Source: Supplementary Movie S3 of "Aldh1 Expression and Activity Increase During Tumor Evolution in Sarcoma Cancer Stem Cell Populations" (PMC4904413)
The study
The authors use human bone marrow mesenchymal stromal cells transformed with defined oncogenic events as a sarcoma cell-of-origin model. They compare these, and cell lines derived from the tumours they form in mice, as ordinary adherent cultures and as floating sphere cultures.

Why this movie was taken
It monitors the sphere-formation assay in MSC-5H-FC cells, a cell-of-origin line carrying hTERT, HPV-16 E6 and E7, SV40 small T antigen, H-RAS-V12 and FUS-CHOP. Cells were plated sparsely in wells coated to prevent attachment, in serum-free medium with EGF, bFGF and 1% methylcellulose, which is meant to limit cell movement and aggregation. The images are greyscale, with no marker colour visible. The view appears to be one field assembled from adjacent tiles, with visible straight seams and black bands above and below. Images are stated to be taken every 8 h during 6 days; the file has 14 frames, fewer than that schedule implies, so exact frame times are unsure. No clock or scale bar is visible.

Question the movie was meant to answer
What do individual cells do over days in this culture, and if multicellular spheres appear, how does each one arise?

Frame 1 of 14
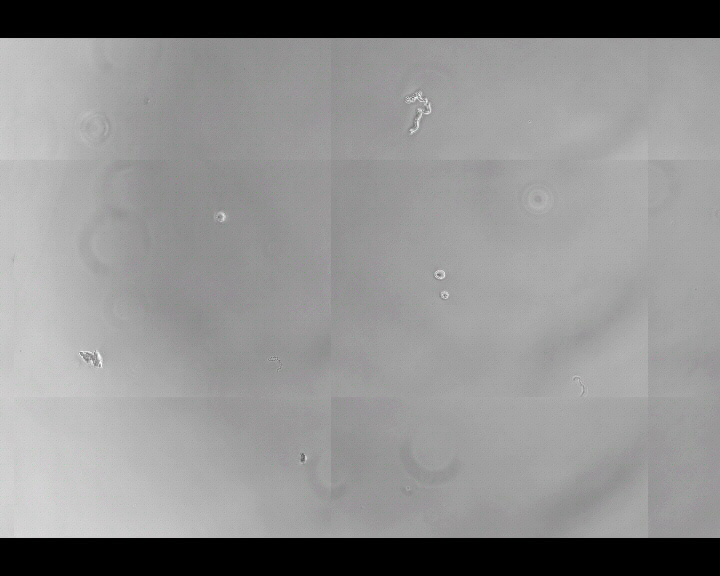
These are human bone marrow stromal cells pushed toward sarcoma: hTERT maintains telomeres, E6 and E7 disable p53 and RB, small T perturbs PP2A, H-RAS-V12 drives growth signalling, and FUS-CHOP is the fusion oncoprotein of myxoid liposarcoma. Normal stromal cells need to adhere and spread to proliferate, and many die without that anchorage. Here the coating denies them a substrate and serum is absent, so a cell must survive and divide on its oncogenic signalling plus EGF and bFGF. Daughters that stay attached to each other would build a clonal sphere; cells that drift together could make a similar-looking one by aggregation, which methylcellulose is meant to limit. Following each founder separates the two.

At the start the system is at the single-cell stage, with no sphere present. Three rounded, refractile bodies look like cells: one alone, and two neighbours separated by a clear gap of roughly one cell diameter. None has spread or put out processes, as expected without adhesion. Faint concentric rings elsewhere are probably bodies still floating out of focus, so three is a minimum count. Roundness alone does not show which are viable or able to divide. The close pair is the place to watch for merging, while the isolated cell offers the cleaner test of clonal growth. The irregular, ragged strands are probably debris or fibres rather than cells.

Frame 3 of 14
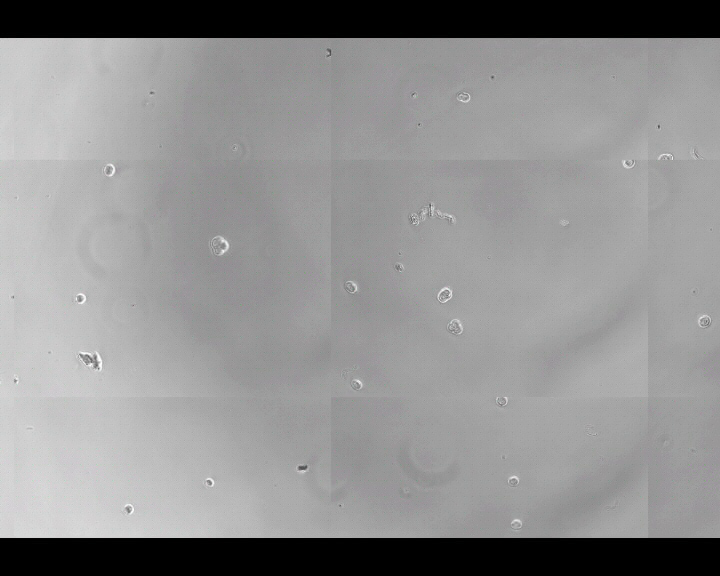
The culture is moving from single cells to small groups, most clearly at the isolated cell. Within about three cell diameters of its starting place there is now a compact cluster of about three lobes, roughly twice the founder's outline, after an uneven intermediate of in-between size. Daughters staying attached after division would produce this, with no second cell seen approaching. However, three cells would need a second division within about 16 h at the stated spacing, which is fast, and the images are too sparse to exclude a cell joining or replacing the founder.

More than a dozen other rounded cells have appeared, nearly as many already in the first interval, far too many and too scattered to be progeny of three. They probably settled into focus or drifted in, so the opening frame undercounted founders. A debris strand also moved many cell diameters in that first interval and then came to rest, so the culture was still settling and lineages from the first frame are insecure. Where the close pair was, two separate bodies remain, each larger and with internal outlines suggesting early division; the gap between them widened before narrowing again, so they are probably unmerged but may not be the same two cells. Two doublets appeared on one side, but only one body now lies near them, beside a single that has not moved.

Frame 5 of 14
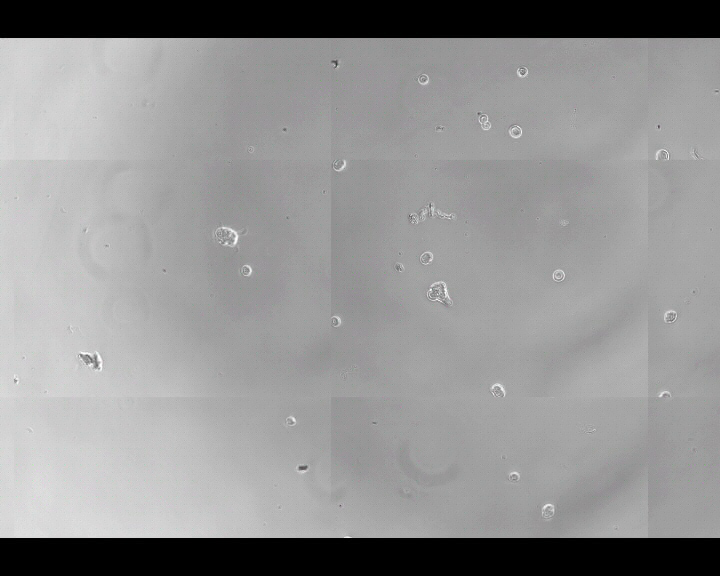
The two clusters stay nearly in place while changing shape, whereas the single round cells shift far between images and mostly cannot be matched. The clusters are therefore probably lightly anchored, or heavier, and the singles float freely. The once-isolated cluster stretched out and extended thin processes, then rounded up into a larger, many-lobed mass that still has fine projections. Its cells are apparently alive and remodelling actin, probably finding weak footholds despite the coating, then pulling back against one another. Continued division fits its growth, but a joining cell could have been missed, and a round cell now lies close by.

The close pair no longer exists as two bodies. One larger, irregular group with a tapering extension lies near the upper partner's place, so the two probably merged, although the lower one could have drifted away. If they merged, this group has more than one founder, despite the methylcellulose. Elsewhere, a two-lobed body may have become a clearer doublet, as after division, but most singles remain single.

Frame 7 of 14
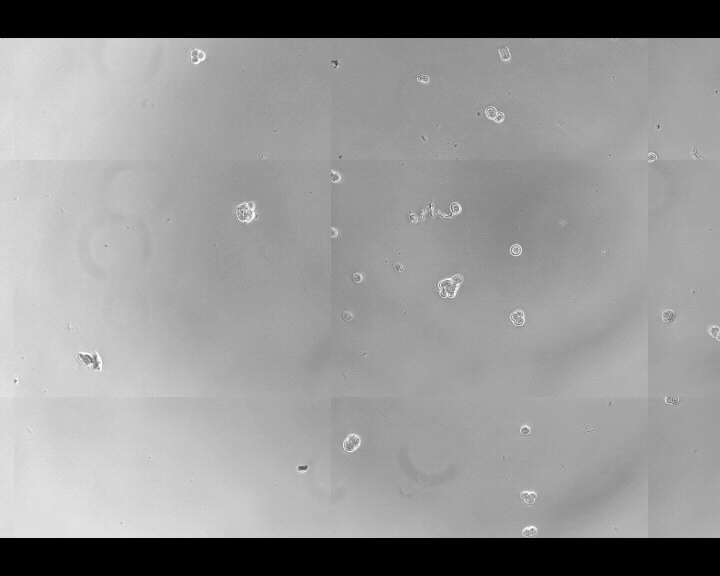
The culture now holds more small groups away from the two original clusters, but division is not the only source. Two multi-lobed groups appear near the top and bottom edges within one interval, with no smaller precursor seen nearby, so they probably drifted in already formed. Near the top, a doublet and two singles give way to an equal doublet and an unequal pair: four cell-sized lobes before and four after. The unequal pair could therefore be two singles that met, as readily as sisters. A single nearby elongates and shows two internal bodies without gaining outline, so it has not clearly divided. Lower down, a two-lobed group becomes three-lobed while drifting, so its cohesion travels with it; this favours daughters staying attached, though no mitosis is seen.

Both larger clusters withdraw their extensions and round up, probably as cortical tension and cell-cell adhesion outcompete weak footholds, then become lobed again. The isolated cluster also shifts by about two cell diameters, which weakens my idea that it is anchored; the second moves less. The single beside each cluster is gone just as a new lobe protrudes, but a single turns up within drifting range of each, one farther from the isolated cluster and one against the strand. Neither cluster need have captured its neighbour, so division or rearrangement is likelier for these lobes, though joining is not excluded.

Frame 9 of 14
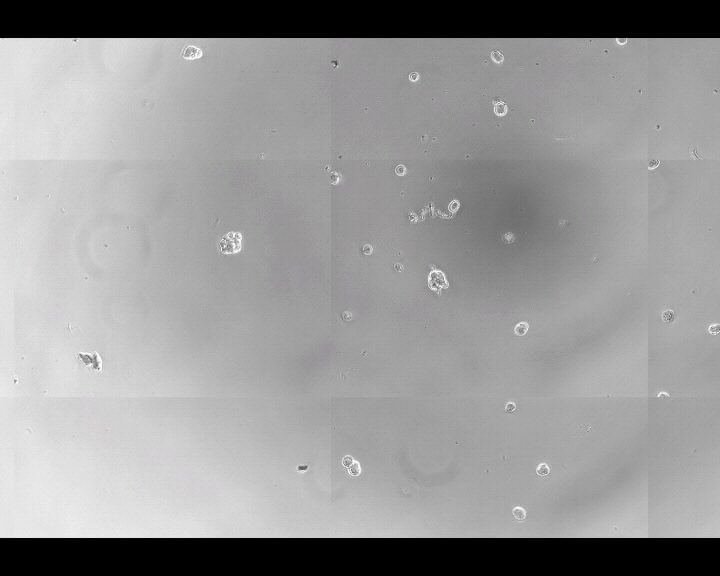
The small groups are now compacting more than visibly multiplying. In the second original cluster the protruding lobe is drawn in, leaving a denser, rounder mass with short ragged projections. Cell-cell adhesion and actomyosin tension probably pull the cells together, hiding their boundaries. The isolated cluster drifts further yet stays cohesive, its outline widens by about 15%, and finer lobes now pack it. That fits continued division, though blebbing or dying cells could look similar; no neighbour is seen joining either cluster.

Several smaller groups also lose their lobes: the three-lobed ones become compact ovals. Near the top, the single that had shown two internal bodies is round again, so it had not divided, and the unequal pair now looks like one large round cell with a dim, ragged little lobe, by overlap, rotation or a failing partner. Lobe counts are therefore a poor measure of cell number. Near the bottom, an oval with internal outlines opens into a clear doublet, by division or by a pair turning. One drifting single turns granular, stops moving and then dims, consistent with death or with settling onto the well out of focus, and many others remain single.

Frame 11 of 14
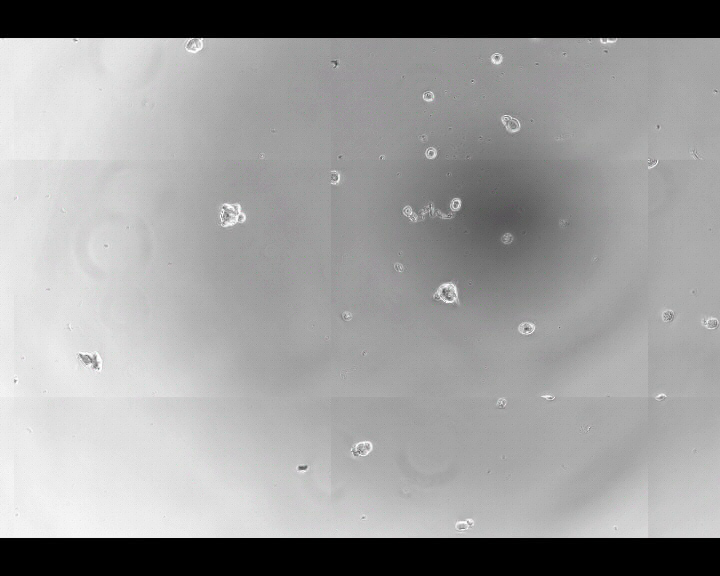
Growth remains slow and uneven, while the groups keep reshaping. The second original cluster first tightens into a smooth, compact mass, then puts out pointed processes again. That reversal suggests living cells whose cortical tension and weak footholds still compete, so compaction is not a one-way step. The isolated cluster drifts, widens by a further tenth or so, and buds out a distinct round lobe. No single was seen approaching it, so a daughter bulging outward or rearrangement is more likely than capture, though neither is proven.

Contact without division is also possible here: a single cell probably drifts to the free end of the strand and stays against it, opposite the cell already at the other end. Debris could thus gather unrelated cells despite methylcellulose.

Near the top, the unequal pair shows two clear lobes again, so its small partner had not been lost; overlap or rotation probably hid it. In the doublet near the bottom, one partner first becomes small and granular, and then the group is a single oval with a ragged granular edge, so a dying partner is likelier than simple compaction. Several dim, granular singles barely move, probably settled and inactive or dead.

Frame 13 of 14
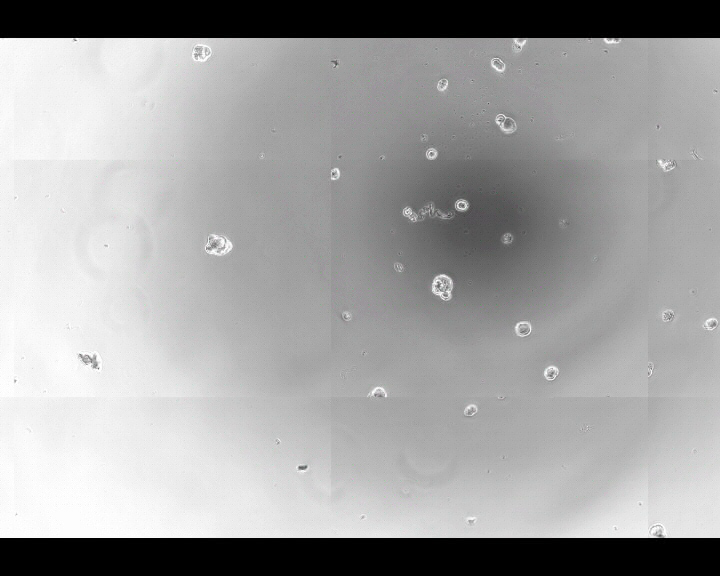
The two larger groups are consolidating, while most founders still fail to grow. The second original cluster pulls in its pointed processes and becomes a rounder, multicellular mass with a small lobe still attached, probably because actomyosin tension and cell-cell adhesion again beat its weak footholds. The isolated cluster drifts, and the bud it had put out is no longer distinct among its broad, tight lobes. With no single seen joining either, division or rearrangement within each is likeliest here, though earlier merging remains possible.

Near the top, the two unequal lobes hold together in nearly the same place and orientation, strengthening a real attached pair over simple rotation; whether they are sisters is still unknown. Two singles nearby become oval, perhaps before division, but neither clearly splits. At the strand, the newly docked cell stays against its end, while the cell that had been held longer at the opposite end slips slightly away. Debris therefore gathers cells, but its hold can be loose and reversible. Several dim, granular singles stay fixed and unchanged, consistent with arrest or death.

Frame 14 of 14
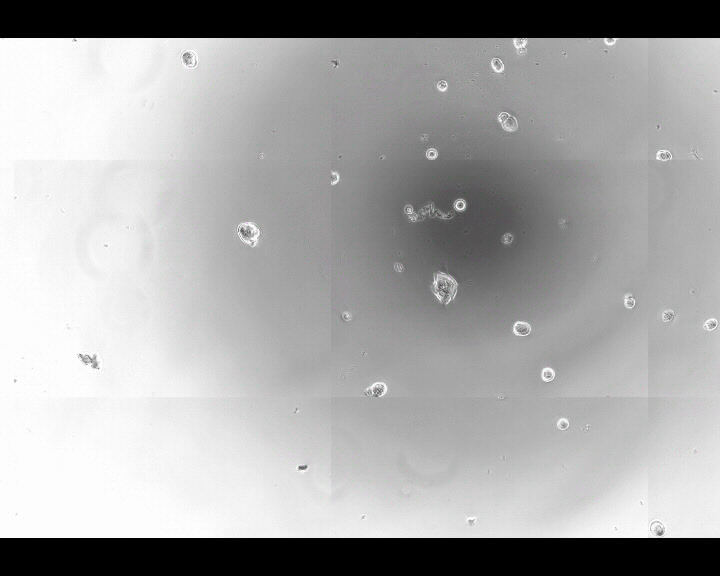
The second original cluster is spreading again: its rounded mass becomes angular, with pointed, sheet-like edges and fine projections. Renewed actin-driven protrusion on weak footholds would explain this, so its cells are probably alive and not committed to a stable sphere. The small attached lobe is no longer distinct and may have been absorbed or hidden. The isolated cluster instead drifts as a unit and tightens, keeping only a small protruding lobe, so internal cohesion outlasts movement.

Near the top, the unequal pair remains attached. One of the oval neighbours rounds up without splitting, weakening my suggestion that it was about to divide. Dim singles remain fixed, probably arrested or dead.

By the end, a few founders or founder groups have made small multicellular masses, while many cells remain single. The isolated cluster best fits clonal growth, whereas the second probably began by merging. With no mitosis clearly seen and gaps of hours between images, neither origin is proven.

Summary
These transformed stromal cells are tested for survival and division without normal anchorage, relying on oncogenic signalling plus EGF and bFGF. At 8 h spacing 14 frames cover about 4.3 days; the paper's two companion movies have 21 frames each, which fits 8 h over at least 6 days, so this file probably stops early.

Frame 1 shows one isolated rounded cell and a close pair. Many other cells have entered view by frame 2, and debris moves far in that interval, so frame 1 undercounts founders and the culture is still settling. By frame 3 (about 16 h) a compact group of about three lobes, twice the founder's outline, lies near the isolated cell's place. Between frames 3 and 4 one irregular group replaces the two bodies at the pair.

From frames 5 to 14 the clusters alternate lobed, compact and protrusive forms, probably as cell-cell adhesion and actomyosin tension oppose weak footholds. The isolated cluster keeps widening until about frame 11. At least two multi-lobed groups drift into view already formed by frame 6. Many cells stay single, and several become or stay dim and granular. The endpoint is a few small multicellular masses, not many large spheres.

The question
The movie answers partly. Individual cells behave unevenly: many stay single and often drift, while a few founders or founder groups form small masses. The isolated cluster (frames 1 to 14) best fits clonal growth: no joining cell was seen, and the single beside it around frame 6 can be accounted for farther away in frame 7. An early joining or replacement before frame 3 could still have been missed. The second cluster probably began by merging: one body vanished between frames 3 and 4 as the other's outline grew by about two thirds, against about a fifth in the isolated cluster. The unequal pair near the top could be sisters, but its lobes are equally explained by two singles meeting between frames 5 and 6. Methylcellulose therefore probably did not prevent all drift and contact; in breast cancer sphere cultures, too, cells drifted clearly in methylcellulose [PMC7865010]. No mitosis is clearly seen, so clonal origin is not proven for any group.

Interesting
1. The two clusters grow differently. The isolated cluster's outline rises about 3.5-fold from frame 1 to frame 11, a third of a fold-change per group of frames late on (468 to 622 square pixels from frames 5 to 11), then eases. The second jumps at the probable merger and stays near 500 from frames 5 to 13. Division may be slower in the second, death may balance it, or compaction and growth in depth may hide it. The difference in outline is moderately certain; its cause is not. Nuclear-labelled 3D imaging with EdU and a caspase reporter would distinguish these.

2. The second cluster repeatedly extends and withdraws processes, ending with sheet-like edges in frame 14, when its outline widens by about 40% in one interval, too fast for growth and better read as spreading. After frame 5 it usually shifts less than one cell diameter between frames, whereas the isolated cluster shifts about two. Its cells may find or deposit adhesive matrix despite the coating, perhaps helped by H-RAS-V12. Reshaping is clear; the mechanism is a guess. Imaging actin and fibronectin, blocking integrin or ROCK, and comparing coatings would test it.

3. Several dim, granular bodies that look like singles barely move: one from frame 2, two from about frame 6, and one from frame 9 to 14, while brighter singles often drift. The last was a drifting, ringed cell until frame 7 and turned granular as it stopped in frame 8. They may be dead, arrested or attached to the well. Fixed position is fairly certain; viability is unknown. Viability dyes, a cell-cycle reporter, and replating individual cells would separate death from reversible arrest.

